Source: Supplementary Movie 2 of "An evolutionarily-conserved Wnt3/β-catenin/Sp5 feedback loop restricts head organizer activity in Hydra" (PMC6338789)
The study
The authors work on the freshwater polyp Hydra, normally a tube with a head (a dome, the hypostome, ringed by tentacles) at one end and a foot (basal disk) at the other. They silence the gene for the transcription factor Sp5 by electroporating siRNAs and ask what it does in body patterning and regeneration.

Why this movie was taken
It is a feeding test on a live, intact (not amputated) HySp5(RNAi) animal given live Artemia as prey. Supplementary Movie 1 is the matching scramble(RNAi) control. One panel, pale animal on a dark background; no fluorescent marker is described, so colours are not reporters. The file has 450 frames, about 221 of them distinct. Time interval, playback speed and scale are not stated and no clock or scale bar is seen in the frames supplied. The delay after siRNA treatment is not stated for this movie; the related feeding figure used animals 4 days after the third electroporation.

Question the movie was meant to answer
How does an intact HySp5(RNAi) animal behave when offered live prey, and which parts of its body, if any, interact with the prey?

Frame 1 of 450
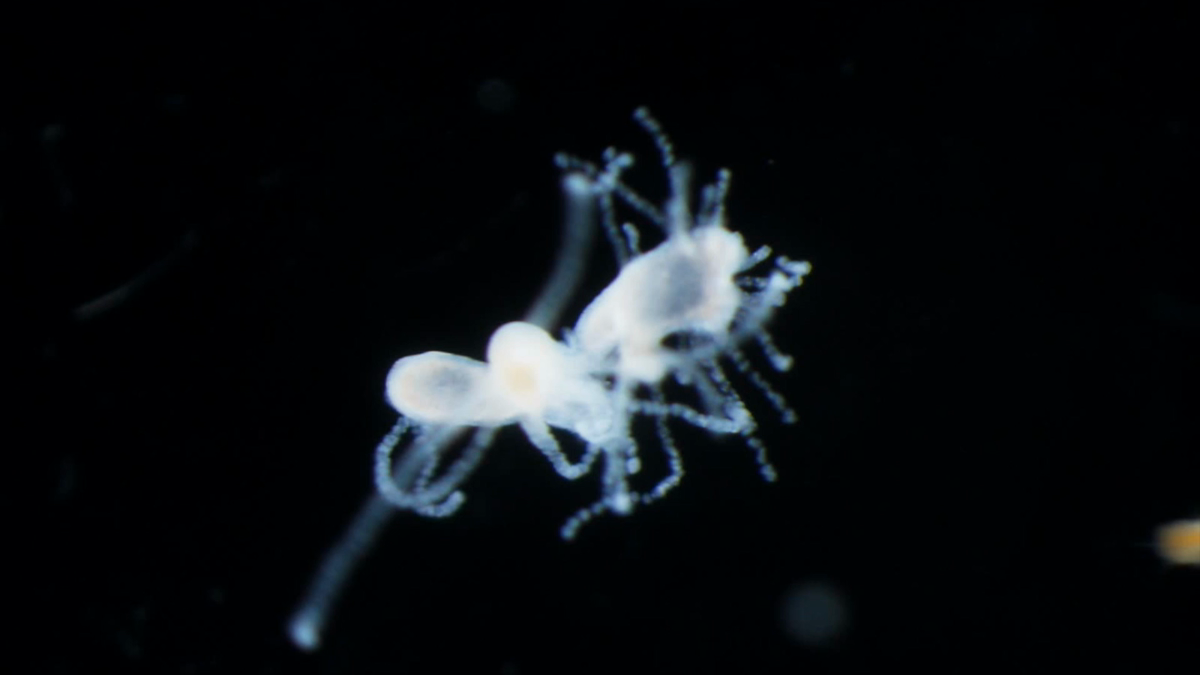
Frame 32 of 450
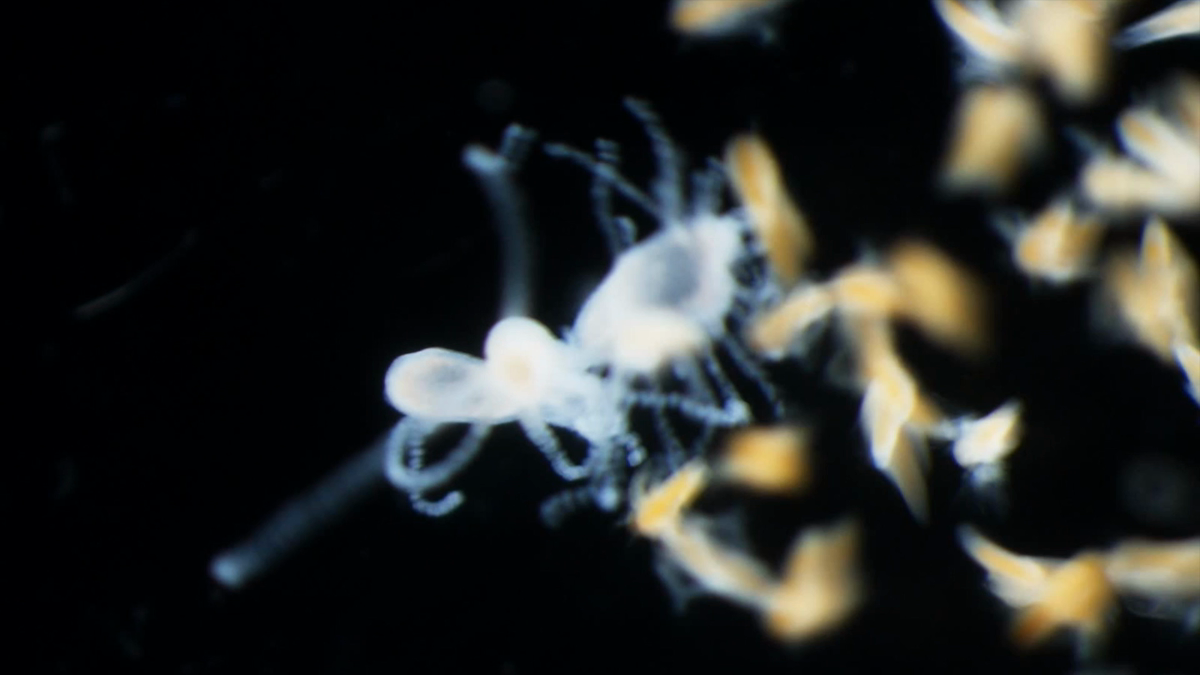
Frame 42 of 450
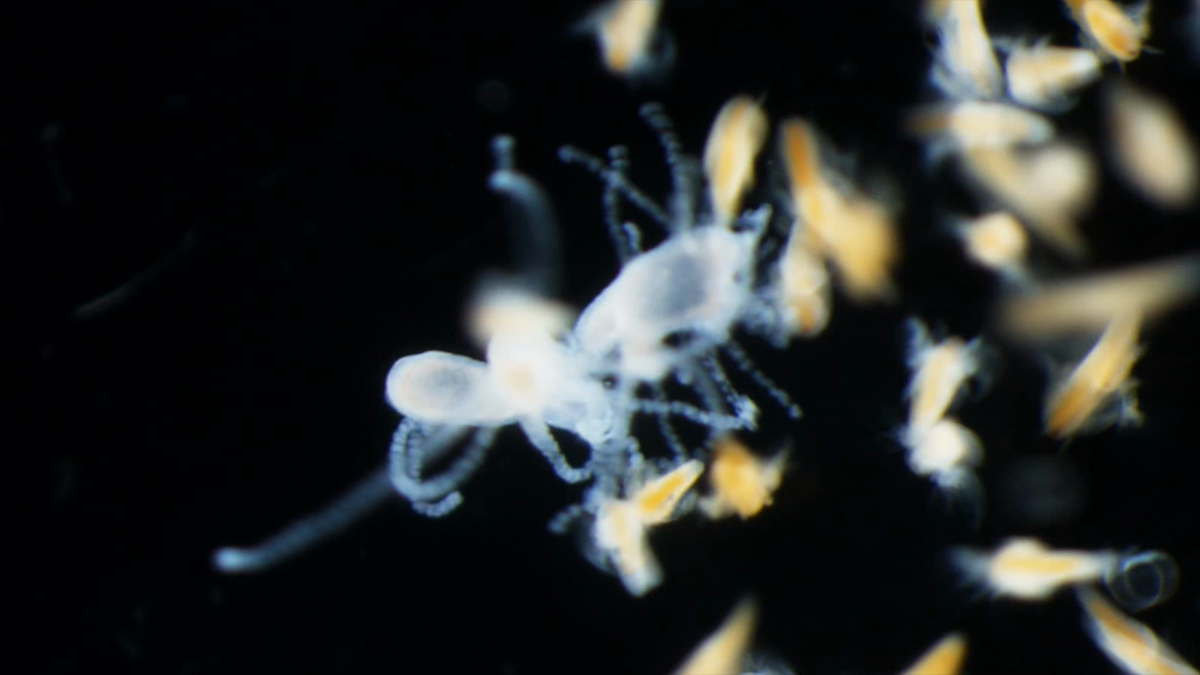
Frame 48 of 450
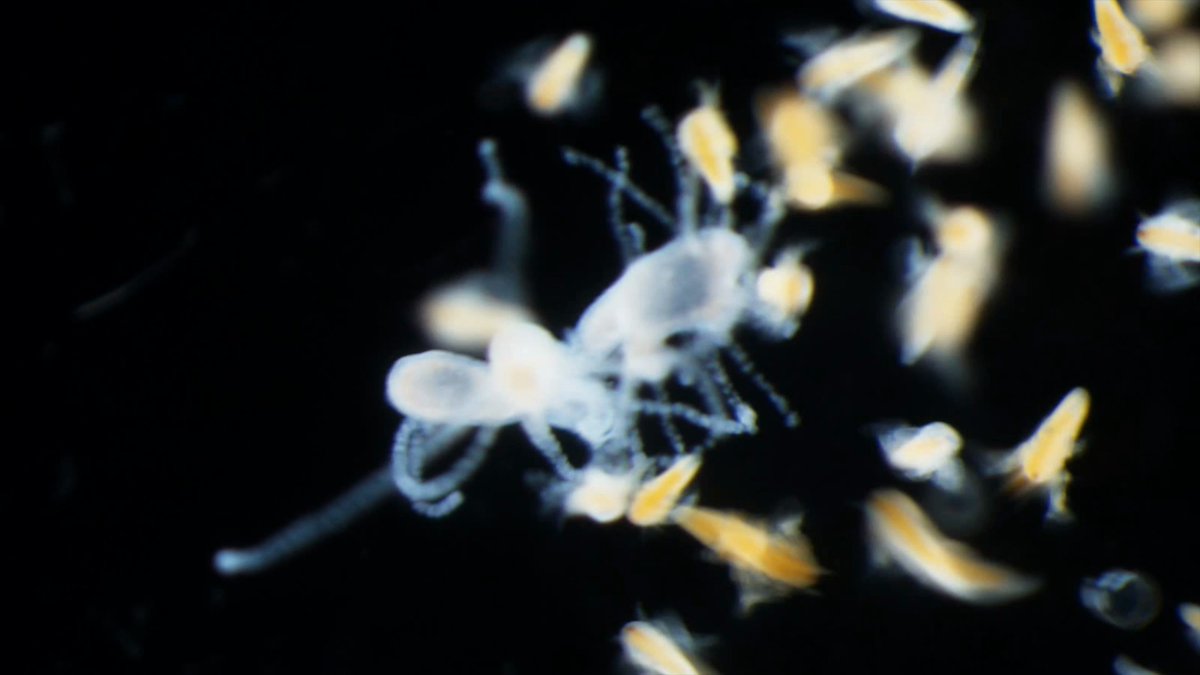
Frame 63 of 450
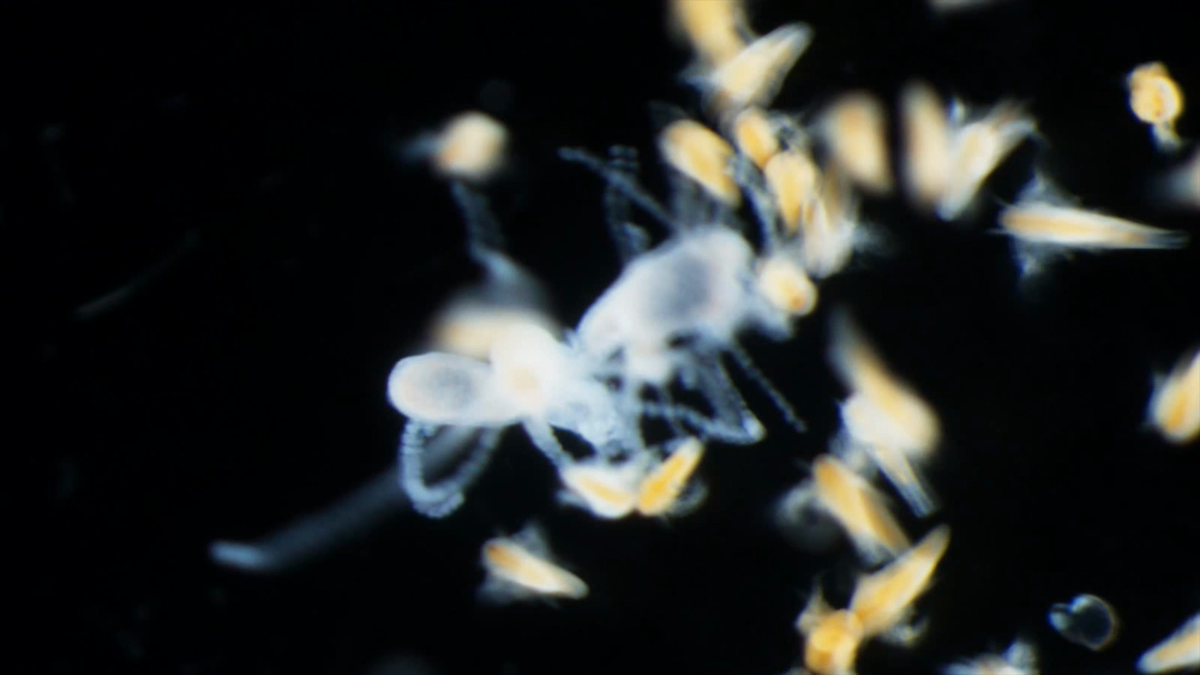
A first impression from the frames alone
The far dome may be an anchored body-column or foot end, not an extra hypostome. The frames show a smooth, finely speckled oval whose outer end carries no tentacles. The tentacles credited to it emerge beneath it, nearer its junction with the middle dome. Its outer edge stays in almost the same place all movie, including frames 90-130, when the upper axis shortens strongly, and no prey is ever held at its tip. In a normal polyp the basal disk adheres and the head end moves (established knowledge). I infer that this could be a contracted aboral end or stump of column. The notes count it as a head and also say no foot is visible. If it is the anchor, one head region should be removed from the count, and its stillness is not evidence for independent heads. A head that was simply unstimulated, or a dome resting on the substrate, also fits.

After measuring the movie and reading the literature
Still oval end is probably not a head
In this one many-headed Hydra, the smooth oval lobe stays put and the tentacle loop that seemed to belong to it slides away, so it is more likely the ordinary foot end of the parent animal, or a headless side branch, than another head, but no foot or head test was done on it.

The tests that would decide what this lobe is, a foot stain, a head-gene stain or a push with water, cannot be made on a movie. What follows is therefore a likely identity in one animal, not a proof.

A normal Hydra has a movable head at one end and a sticking foot at the other. When Sp5 is silenced, extra axes and heads grow from the side, so it is easy to count every rounded lobe as a head. The first reader doubted the smooth oval at the left, and the doubt is well founded.

The oval hardly moves. Its edge stays within a 381-387 px window in 213 of 215 distinct frames in which prey does not cover it, while the upper crown swings more than 100 px. The background is steady. In one scramble control the foot is as still; in the other the foot patch pivots up to about 20 px. Both control heads move.

The tentacles are more telling. At the start some emerge below the oval, even near its outer end. In frames 146-174 the loop slides out from beneath and leads back to the junction with the middle dome. Through frames 154-273 the outer lower edge is bare, except for a small fixed nub. Later, tentacles overlie the margin and nub again, so one attached tentacle cannot be excluded. Prey crosses the tip in 7 of 222 distinct frames and is not held.

This weakens the 'extra head' reading without proving a foot. The best fit is the contracted lower column and foot of the parent. About 8 of 15 Sp5-silenced animals in Supplementary Fig. 9 show, by eye, such a blunt bare end, never arrowed as a head, as does Supplementary Fig. 6a. But the paper also shows smooth ectopic axes without tentacles, and these could look the same. Stillness does not separate them, because a lobe can rest on the dish without sticking, and the middle dome also moves little. The nub could be part of a foot, a tentacle rudiment or debris.

The paper makes no claim about this oval. Fig. 2e seems to be a frame of this movie, with arrows on caught prey only. Its statement that ectopic heads catch prey does not need the oval to be a head. What changes is the head count in notes on this movie: one fewer is safer. That is ordinary anatomy, already visible in the paper's supplements, so interest is low.

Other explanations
1. Headless ectopic axis (about 20%). For: Fig. 2a shows smooth tentacle-free ectopic axes; Supplementary Fig. 6a a headless upper axis. The nub could be a tentacle rudiment. Stillness fits equally. Against: it is the far end of the animal, and blunt parental ends are common at this stage.
2. A head with hidden or withdrawn tentacles (about 12%). For: underside unseen; the nub, and later contact between a tentacle and the nub, leave one attached tentacle possible. Against: bare outer edge in frames 154-273, no mouth seen, no prey held at the tip.
3. A lobe lying passively, not stuck. This concerns anchorage, not identity, and the movie does not exclude it.
4. Artefact of drift, frozen region or tracking (under 3%): the background is steady and large motion is recovered.

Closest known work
PMC6338789 (source; passages, figures and supplements opened) is nearest: it shows the retained blunt parental end and headless ectopic axes in other animals. What is left as new is only the label for this one lobe in Movie 2, which the paper does not give.
PMC11201823 (opened by keyword): Sp5(RNAi) makes Hv_Basel multi-headed without affecting the original head region; nothing found on this lobe.
PMC3882753 (opened by keyword): body-column contractions in normal polyps; not about this lobe.
PMC5080974 (abstract only): basal disk cells secrete glue for temporary attachment; general support only.

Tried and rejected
Finding the pivot of the long out-of-focus tentacle by line fits failed: 5 usable fits, pivot off the animal. First edge measurement used wrong rows. In a check edge values were spoiled by prey in a few frames, and registration failed at frames 222 and 400. Movie 4 foot tracking lost its target under prey, correlation 0.55-0.73. One script ran out of memory and was rewritten. My earlier statement that no tentacle stays at the outline was too wide; it holds only for frames 154-273 and excludes the nub.

